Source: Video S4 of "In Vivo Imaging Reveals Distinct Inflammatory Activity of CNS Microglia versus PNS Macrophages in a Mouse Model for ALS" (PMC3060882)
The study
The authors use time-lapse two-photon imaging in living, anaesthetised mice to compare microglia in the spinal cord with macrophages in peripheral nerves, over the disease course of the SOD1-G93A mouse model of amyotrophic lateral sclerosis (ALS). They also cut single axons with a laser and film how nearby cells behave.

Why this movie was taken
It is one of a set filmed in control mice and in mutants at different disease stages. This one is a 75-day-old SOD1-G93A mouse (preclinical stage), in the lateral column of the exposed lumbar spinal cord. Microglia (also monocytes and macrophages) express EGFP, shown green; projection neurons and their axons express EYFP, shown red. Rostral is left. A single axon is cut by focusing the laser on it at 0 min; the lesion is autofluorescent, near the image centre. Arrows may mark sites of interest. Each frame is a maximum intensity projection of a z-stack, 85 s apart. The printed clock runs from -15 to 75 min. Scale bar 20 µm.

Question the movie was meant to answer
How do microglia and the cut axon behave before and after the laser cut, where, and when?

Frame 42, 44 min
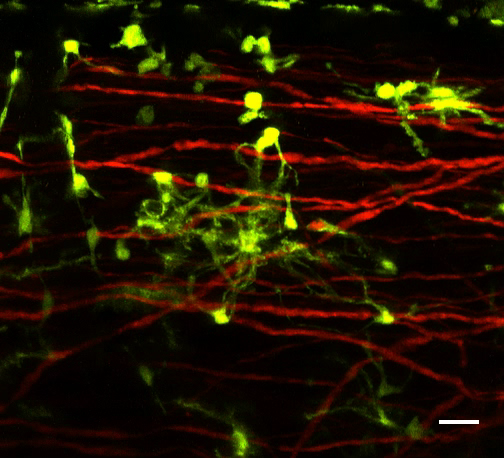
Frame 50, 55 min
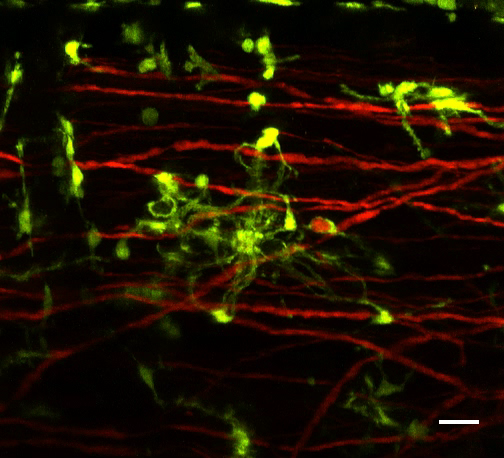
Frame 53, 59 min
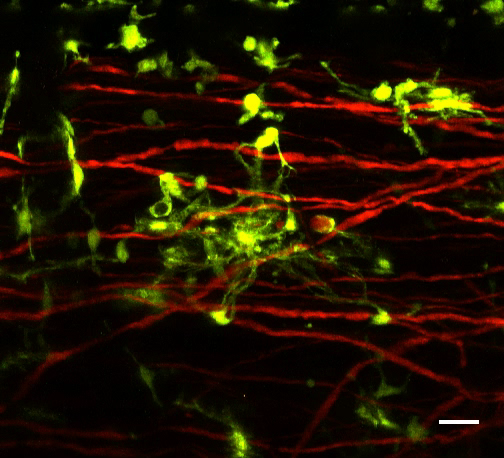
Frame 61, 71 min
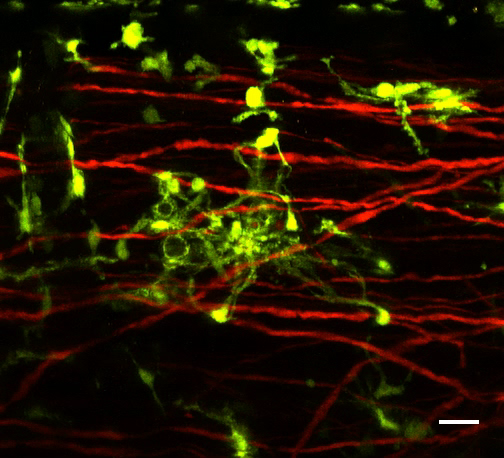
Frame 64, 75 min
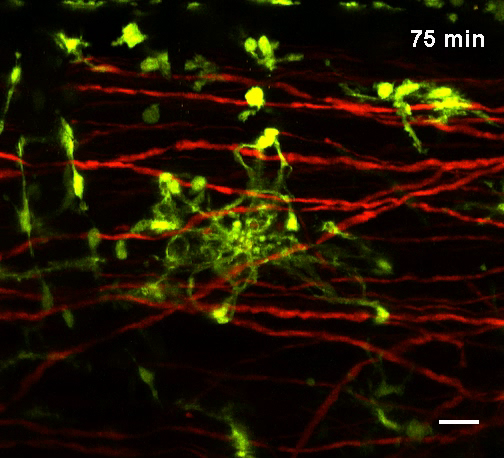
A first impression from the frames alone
A microglia-wrapped axon end bulb loses all visible EYFP within one or two frames. Seen: an oval EYFP-filled bulb about 10 µm long is capped and then rimmed by EGFP at 54-59 min. It is still full-sized but dimmer at 59 min and gone at 61 min, leaving a lobed EGFP remnant to 75 min. Neighbouring axons stay visible. Known: EYFP dims in acid, and membrane rupture releases cytosolic proteins. Inference: either a sealed stump ruptured, or microglia detached and acidified a piece of living axon tip. The second would be an unusually fast trimming of an end bulb. The one-fifth dimming before the loss could be early acidification or leak.

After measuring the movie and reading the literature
Microglia-cupped axon bulb empties within 85 seconds
In one filmed event, a swollen end of a laser-cut nerve fibre, held in a microglial cup, lost all detectable axonal fluorescence between two frames 85 seconds apart, and the cup closed over the space; whether the bulb burst or was swallowed and quenched cannot be settled from this movie.

One event in one mouse is described here; the raw z-stack, pH and membrane markers and microglial depletion that would settle its mechanism are not available.

After the cut, a swelling forms on the caudal side about 33 µm from the lesion, and its EYFP roughly triples between about 30 and 58 min. From about 28-34 min a microglial process caps it, and by 44-58 min a thin rim is visible round most of its outline. It is then about 10 x 9 µm. At f53 (59 min) it is 15-30% dimmer, depending on the mask. In the next frame, 85 s later, EYFP falls from 100 to 3 units and the red-to-green ratio equals that of pure microglia. At the same moment green in the spot doubles and the combined footprint shrinks by a quarter to a solid patch. Neighbouring axons, registration and frame correlation are unchanged; the focus step comes two frames earlier. A search for abrupt losses finds no other sizeable one in the movie. The reader's observation is confirmed.

The authors already report this bulb as engulfed and then phagocytosed. What they do not describe, in what I read, is the speed and the closing of the cup. A closed, acid-quenched phagosome should at least briefly leave a dark ball with a green rim, as other rings in the movie do; none remains. I therefore favour emptying or bursting (about 45%), an inference. Several measurements do not help it: no halo of released EYFP, no dimming of the caudal axon, and a 57% rise in total local green that suggests active closure by microglia. Masks disagree on which side dims first. Fast phagocytosis with quenching (about 30%) and removal in depth (about 17%) stay open. Whether the tip was alive or attached cannot be seen, so the reader's "living tip" option is untested, and so is any causal role of microglia.

No confirmed case appears in 0 of 5 other movies opened; 0 of 2 mostly uncapped bulbs in S8 vanish by 60 min. With one cupped bulb this cannot show that the cup matters.

Spheroid rupture is known in culture and microglial uptake of neuronal material in vivo. This is a new, single case of known processes. Planes around f52-54 of the raw stack would be the first test.

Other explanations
1. True phagocytosis with EYFP quenched by acid and rapid shrinkage or break-up of the phagosome; near the authors' reading, though they do not mention acid. About 30%. For: cup, near-complete rim, green rising 57% as the patch fills, no halo, no draining of the axon. Against: all EYFP and the round outline go within 85 s for a 10 µm object, and no ring remains.
2. Bulb pulled out of the projected volume or broken up and carried off. About 17%. For: projections only; stack limits unknown. Against: cup remnant and crossing axons stay in view unchanged; no registration or correlation step at f53-54; no EYFP fragments seen leaving. The faint red sphere at (277,232) coexists with the bulb at f52-53 and appears with the focus step.
3. Imaging artefact. About 3%. Neighbours unchanged, correlation ordinary, bulb essentially unsaturated (1% or less of red pixels).
4. Ordinary slow degeneration, as in uncapped bulbs. About 5%. S8 bulbs (0 of 2 lost) decline over tens of minutes.

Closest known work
Nearest: PMC3060882 (source, opened): the same bulb, already reported as engulfed and phagocytosed. Left as new: only the timing (one 85 s interval), the cup closing at that moment, and the doubt about phagocytosis.
PMC7508847 (passages opened): injured axonal spheroids swell, leak and rupture, with dextran entry from about 50 min. Same: swollen compartment failing on a similar clock. Differs: cultured sympathetic axons, no microglia, smaller spheroids.
PMC4553390 (passages opened): zebrafish spinal microglia take up debris of laser-killed neurons in 20-30 min, then fluorescence fades. Differs: soma debris, 3-8 min sampling, no abrupt emptying in the passages read.
PMC7963485 (passages opened): microglial trogocytosis of axons in living Xenopus with pH-stable GFP because ordinary labels quench. Differs: uninjured axons, small bites.
PMC7677840 and PMC4437044, passages opened: cut or contused axons in vivo; no match for cupped bulbs found.

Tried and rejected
- Focus or stage jump at the loss: rejected; the step is at f51-52.
- EYFP masked by bright EGFP: rejected; R/G falls to the microglial 0.71.
- Bulb displaced to the red sphere at (277,232): rejected; both present at f52-53.
- Leak halo: sought, not found; goes against rupture, weakly, with no positive control.
- Draining of the caudal axon: sought, not found; goes against rupture of a bulb still joined to it.
- One-sided dimming or opening of the rim at f53: dropped as evidence; masks disagree and EYFP bleeds into the rim.
- S8 hit at f39: shape change, not loss.
- First R/G box overlapped the oblique axon; replaced in a check.
- S5 hits (14): not individually checked.

